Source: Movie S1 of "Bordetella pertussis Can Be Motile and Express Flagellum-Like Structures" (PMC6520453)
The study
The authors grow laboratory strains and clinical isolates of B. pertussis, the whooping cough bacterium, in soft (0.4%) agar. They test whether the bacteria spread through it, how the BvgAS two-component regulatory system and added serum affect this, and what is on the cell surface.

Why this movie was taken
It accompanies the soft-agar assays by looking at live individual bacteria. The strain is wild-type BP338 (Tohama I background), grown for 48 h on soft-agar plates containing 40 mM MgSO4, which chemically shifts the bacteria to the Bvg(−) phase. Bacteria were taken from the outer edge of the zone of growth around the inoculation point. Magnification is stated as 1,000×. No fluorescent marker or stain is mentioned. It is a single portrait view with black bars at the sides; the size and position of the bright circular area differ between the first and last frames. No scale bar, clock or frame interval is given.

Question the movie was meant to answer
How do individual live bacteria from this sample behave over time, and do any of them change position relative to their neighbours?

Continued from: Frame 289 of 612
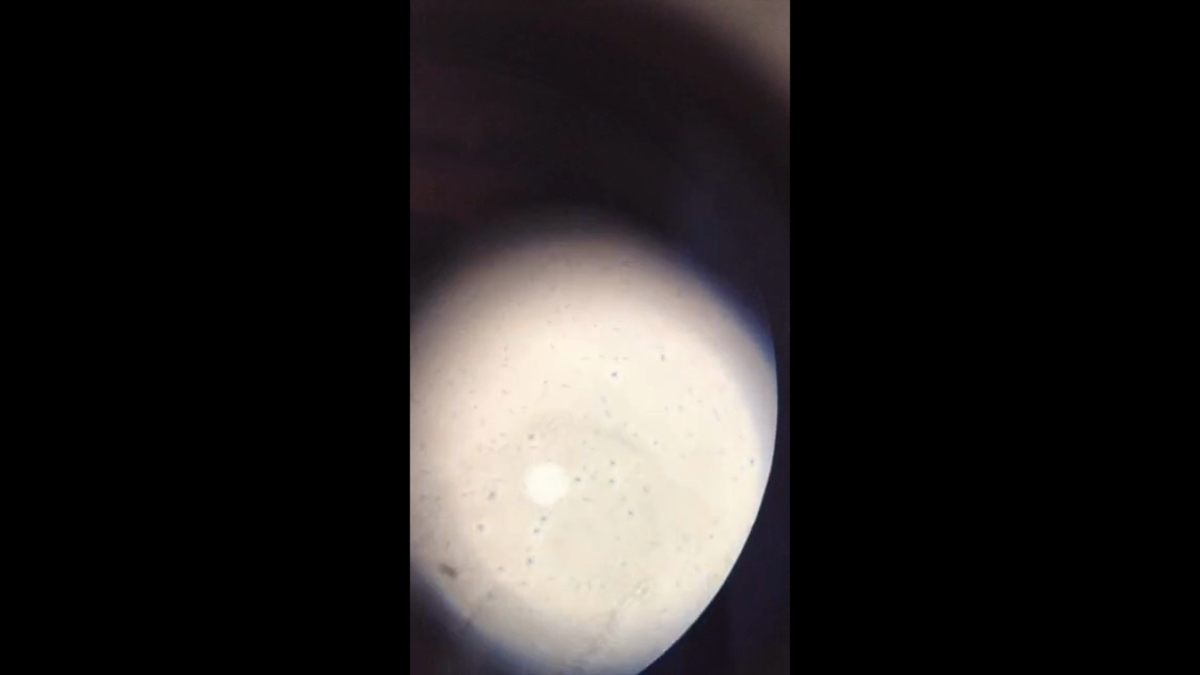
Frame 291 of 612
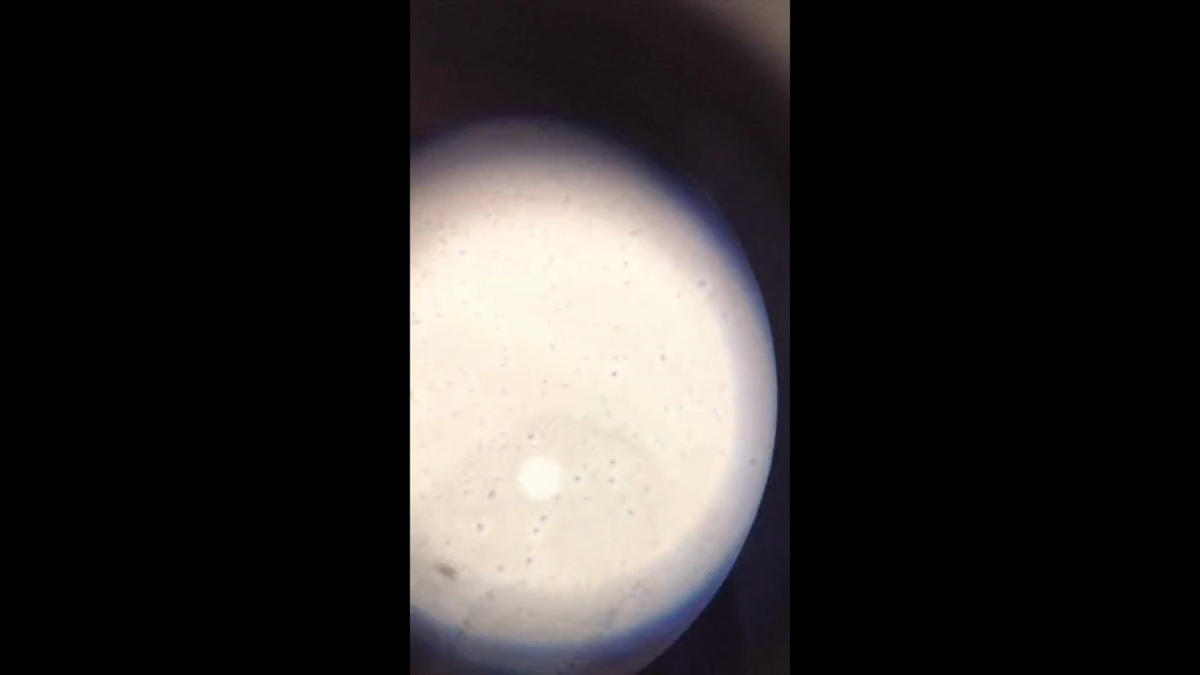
No swimmer moves far enough here to judge, and the held bacteria around the dense particle keep their spacing and angles. The many short rods now in view beyond them were uncovered as the light slid across, so they did not swim in. At ordinary video speed, two frames last about 0.07 s. The cells already known to swim would cover only about a third to two thirds of a body length, so this interval cannot separate held, drifting and swimming cells.

What it adds is a larger population to watch. The uncovered rods are again mostly single, small and pointing in many directions, so the sparse, unaligned arrangement extends well beyond the first patch. Swimmers have so far been a small minority among the held rods. Following dozens more cells makes that fraction easier to judge, but whether these new cells are held or free needs a longer interval.

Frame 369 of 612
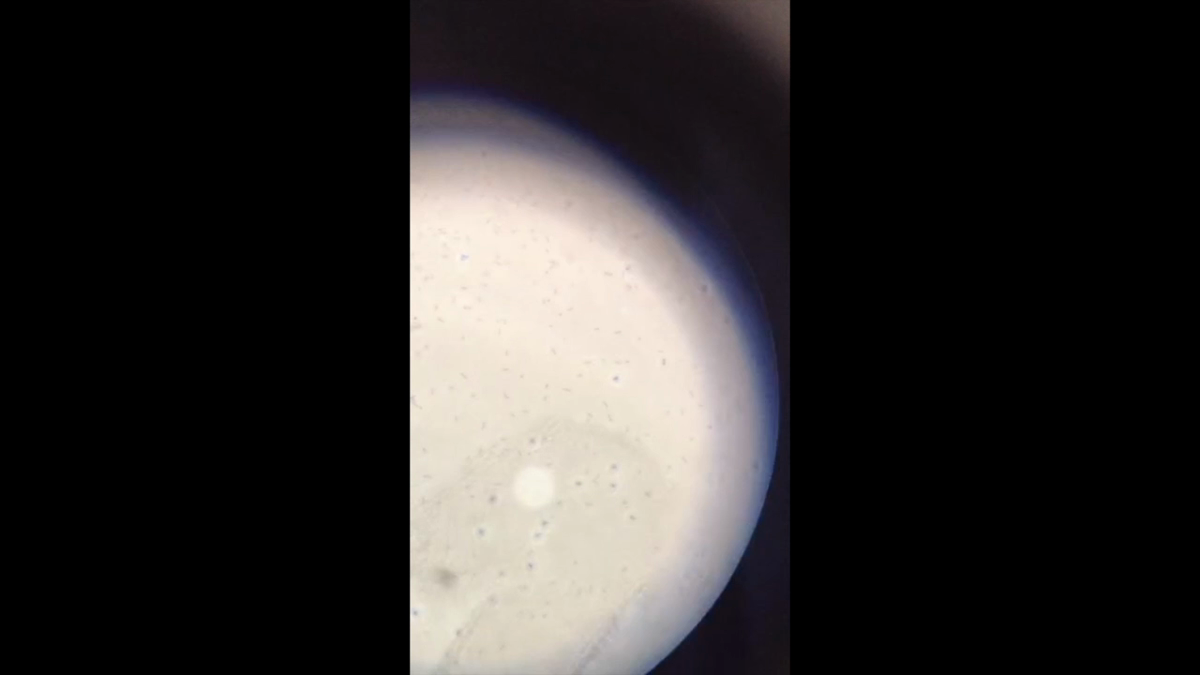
Many bacteria swim during this longer interval, though most of the newly uncovered rods prove to be held. The fastest crosses the denser rods on a nearly straight path of about 13 body lengths in 1.3 s at ordinary video speed. A second covers about 12 body lengths in 2.5 s, and others move through the sparse side, near the debris trail and beyond the pale glare, some on curved paths. Their headings differ, so they are not being carried together. If the cells are about a micrometre long, these speeds are roughly 5 to 10 µm/s, plausible for flagellar swimming.

Around them, dozens of short rods keep their spacing and angles with the cells around the dense particle, apart from one small shared shift. At a given moment about ten moving bodies can be followed against some 110 held spots, so roughly one in ten objects moves. That is only a rough share, because some held spots may be debris and swimmers above or below the focal plane are missed. Under the same Bvg(−) conditions, then, some cells swim while most remain held.

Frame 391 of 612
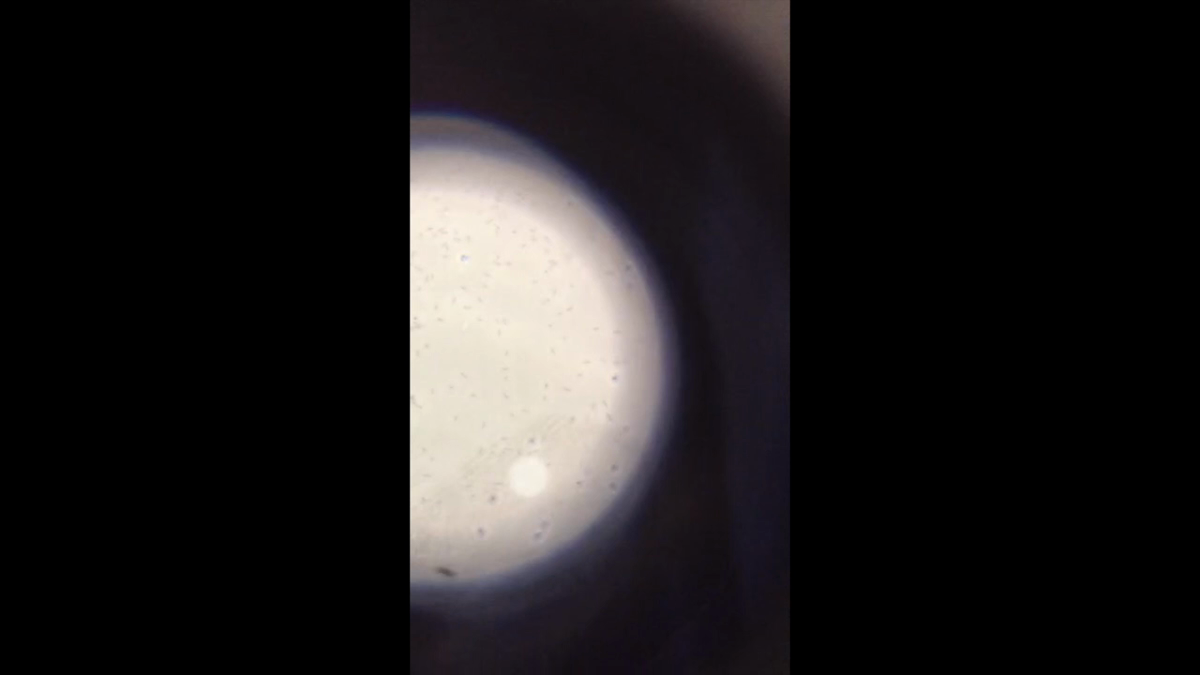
Swimming bacteria can steer: near the edge of the view, on the side of the denser rods, a cell rounds a bend and heads back the way it came, covering about six body lengths in 0.7 s at ordinary video speed. Another crosses about four body lengths below the slanted rods, and a third, near the debris trail, covers a similar distance in 0.5 s. In other flagellated bacteria, cells swimming close to glass often follow curved paths because the body and the filaments rotate in opposite directions; that may explain the bend, but no filament is visible.

Crawling is a poor explanation. Other bacteria pull themselves over surfaces with retractile type IV pili at up to about 1 µm/s, whereas the turning cell covers some nine body lengths per second. The well-known *B. pertussis* fimbriae do not retract, and they are Bvg-activated, so they should be scarce here.

The held rods keep their places, and those toward the rim vanish only because the light shrinks over them. The dark fragment sharpens where it already lay, so the optics changed.

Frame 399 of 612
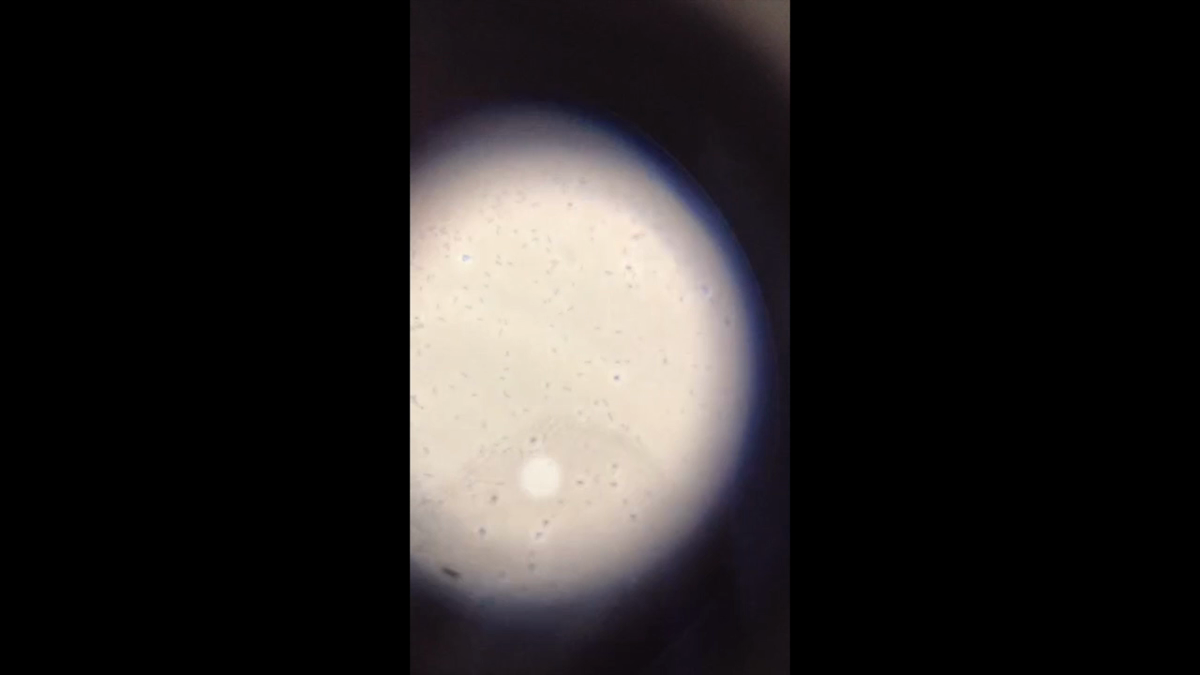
The cell that rounded the bend keeps moving away from it, and another swims on between the slanted rods and the pale glare side. Each covers a little more than one body length in eight frames, about 0.3 s at ordinary video speed, while the scattered rods around them keep their spacing and angles. The interval is short, so their steady headings carry more weight than the distance. Cells newly in view were uncovered as the light slid across and have been visible too briefly to test.

The dark fragment also appears to shift, by a small distance relative to the bacteria. It is much larger than a *B. pertussis* cell and keeps its shape and roughly its angle, so parallax from another depth or from the optics explains this better than propulsion. It is therefore a poor reference for judging whether cells move, and the neighbouring held rods are safer.

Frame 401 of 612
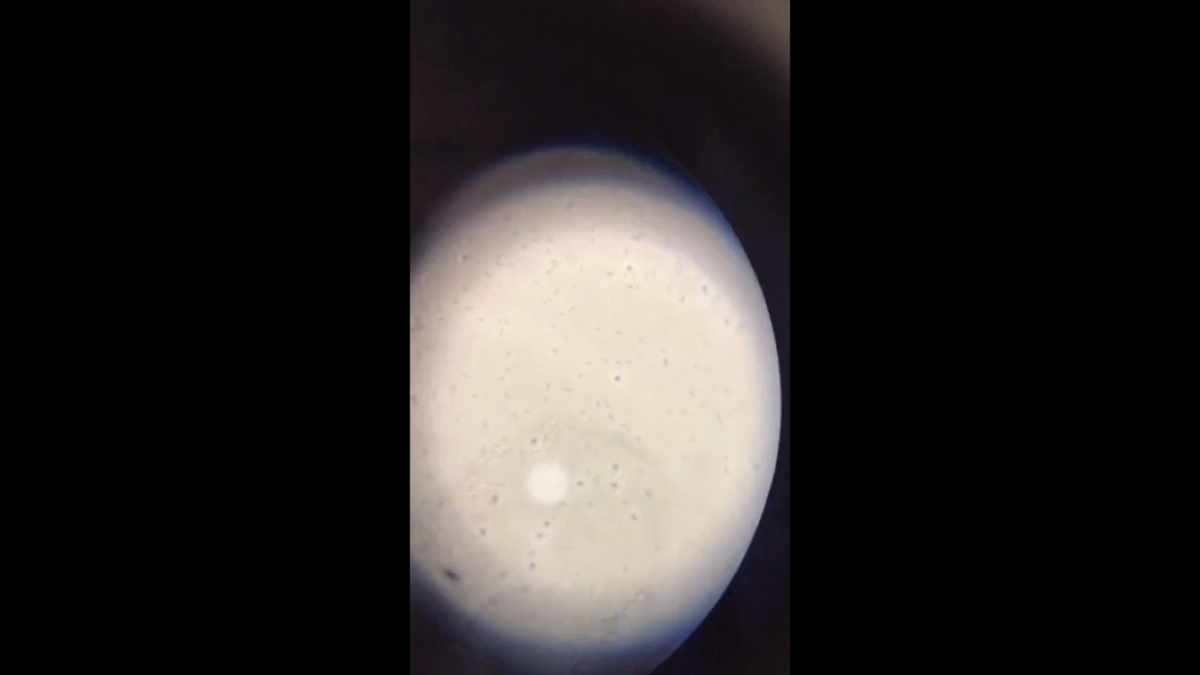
No bacterium moves far enough here to add to the case for swimming. At ordinary video speed, two frames last about 0.07 s, when the known swimmers would cover well under a body length, which is close to reading error. The two dark spots beside the pale glare and the rods above them keep their spacing, with only a tiny shared shift. Cells at the newly lit side were uncovered as the light slid over them, and those on the opposite side dimmed as it left.

The uncovered patch does show that the cells are unevenly spread: it holds only a few faint spots, while the opposite side holds many more rods. Uneven deposition during sampling probably explains this, though weak contrast near the rim could hide cells. Swimmers have been followed on both sides, in different directions, so the gradient is not evidence of migration one way.

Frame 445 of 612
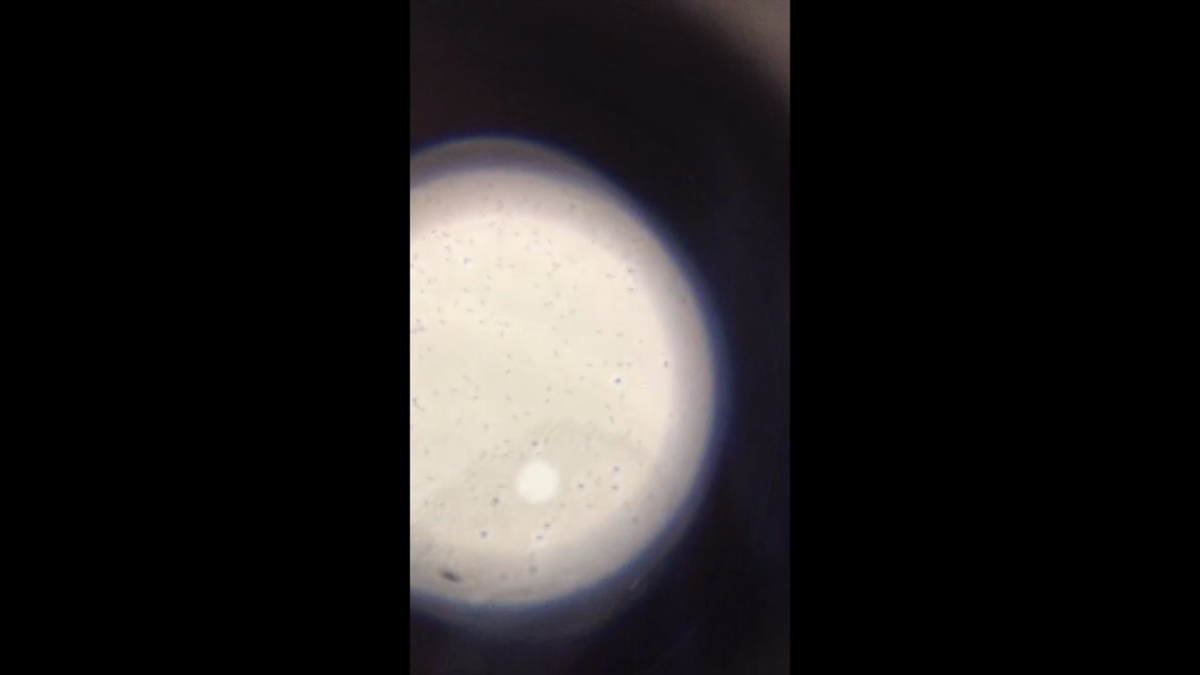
Three swimming bacteria meet around the two slanted rods near the dense particle and separate again. One passes the rods and runs on for about six body lengths in 1.3 s at ordinary video speed. A second comes up from the far side, slips within a body length or two of the first, and carries on about five body lengths toward the dense particle. A third starts close to the first and goes off toward the pale glare. Cells so close together leaving in different directions cannot be carried by a shared current, and the held slanted rods between them give a fixed reference.

The other rods and haloed spots, including those uncovered too recently to judge before, keep their spacing for as long as they stay lit. Held and swimming cells thus lie side by side, within a few body lengths, so local conditions such as oxygen or sulfate cannot easily account for the difference. Sticking, or a difference between the cells themselves, is likelier.

A tiny bright point near the rim may also shift by about a cell length, but diffusion could do that.

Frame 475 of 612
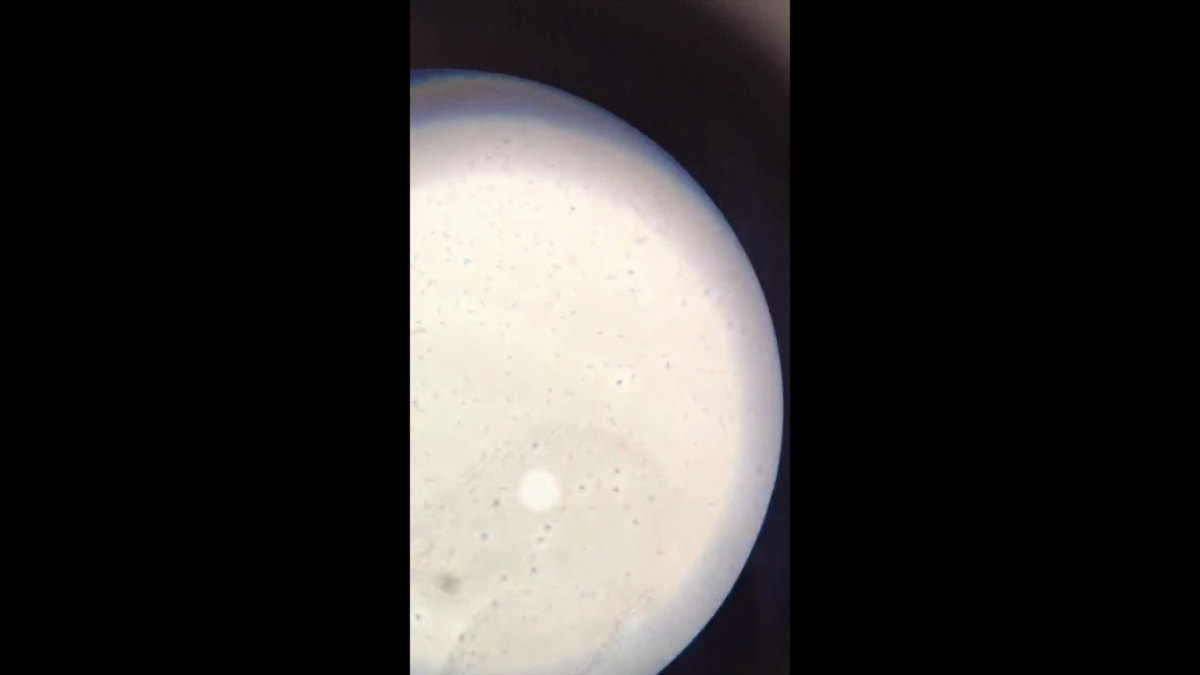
Swimming bacteria continue to move independently through the held population. One passes within about two body lengths of the dense particle and keeps going, covering about four body lengths in 1 s at ordinary video speed. Another covers a similar distance toward the pale glare, and two more, among the scattered rods and in the denser area, each cover about three. Their headings all differ. The swimmers are dark, short bodies like the held rods, so they are probably the same cells set free.

The held rods in the denser area and the paired dark spots beside the pale glare keep their spacing and angles, apart from a small shared shift. As the light widens, it uncovers a few faint spots and the clumped trails, none of which can be called arrivals.

The tiny bright points are less informative. The candidate noted last time is missing from its place although that place is lit again, and similar points flicker into view elsewhere, but they give no dependable path, and changed focus or light could hide them.

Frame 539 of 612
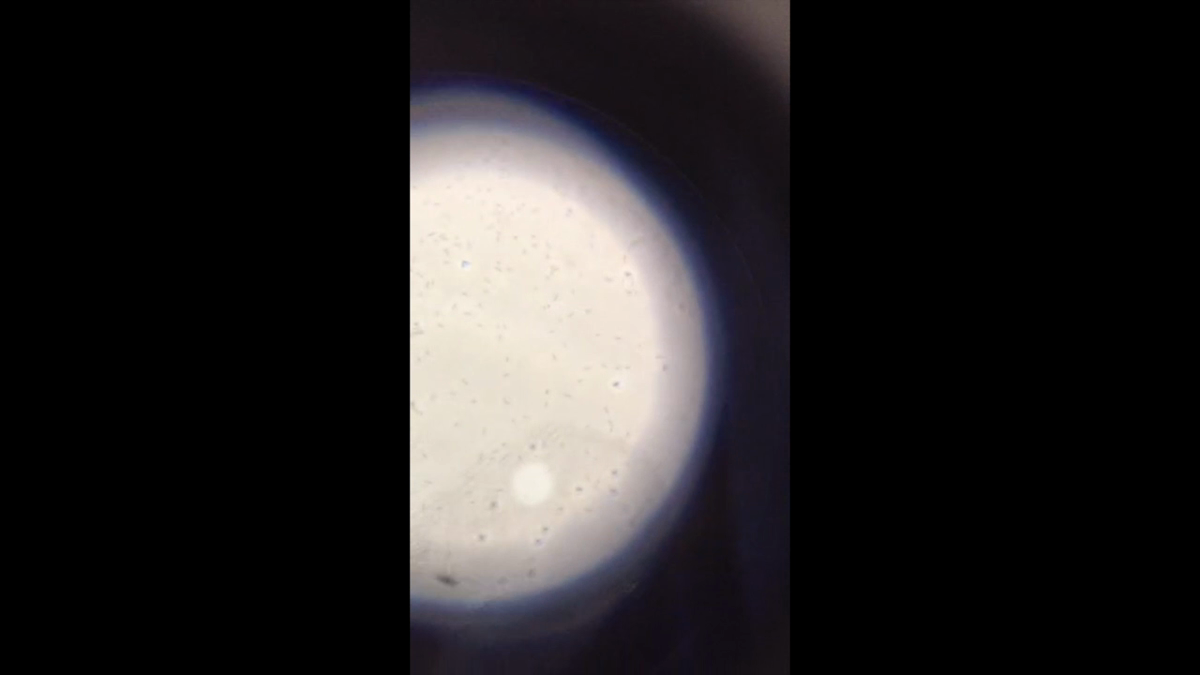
Directed swimming and mere jostling can now be compared in the same view. In the denser area one cell swims almost straight for about 12 body lengths in 1.9 s at ordinary video speed, while another covers about six nearby. Elsewhere a cell moves about seven body lengths back toward the paired dark spots, and the one that passed the dense particle continues past the thicker rod. By contrast, a body beside the slanted rods jitters over a body length or so and gets nowhere, as a loose cell diffusing or one tethered loosely would. The straight runs are therefore not Brownian motion.

The rest of the bacteria are still held: the haloed spot in the open area, the row of rods and the dark spots near the glare keep their spacing, all sharing one small shift.

Swimmers among mostly held cells fit spreading in soft agar. With a doubling time of several hours, 48 h allows roughly ten divisions, so a swimming minority could carry the edge outward and leave daughters behind. That is a guess, and how much of the held majority stuck only after sampling is unknown.

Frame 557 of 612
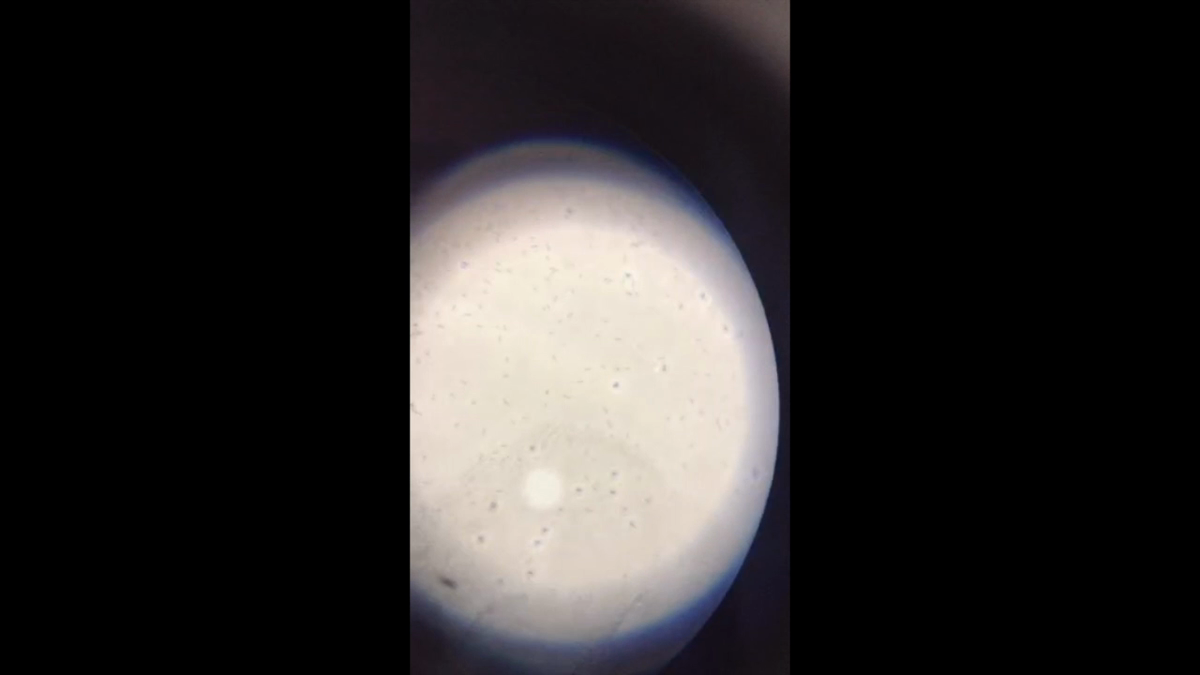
The straight-running cell in the denser area keeps its course, covering another three to four body lengths in about 0.6 s at ordinary video speed. Another cell, nearer the rim, moves about four body lengths on a different heading. The rods around them, the paired dark spots beside the pale glare and the dark spot above them keep their spacing while the light slides across. It uncovers faint spots near the far rim, too recently to test, and hides cells on the other side.

The rounder, haloed spots on the sparse side need caution. A coccobacillus stuck by one pole would look round, but it should be no wider than the rods, and these look broader and darker. Out-of-focus cells, small clumps or debris probably explain them better. The case for a held population should therefore rest mainly on the rods, and the sparse side may contain few held bacteria. The swimmers are better identified, because debris would not drive itself along such a path.

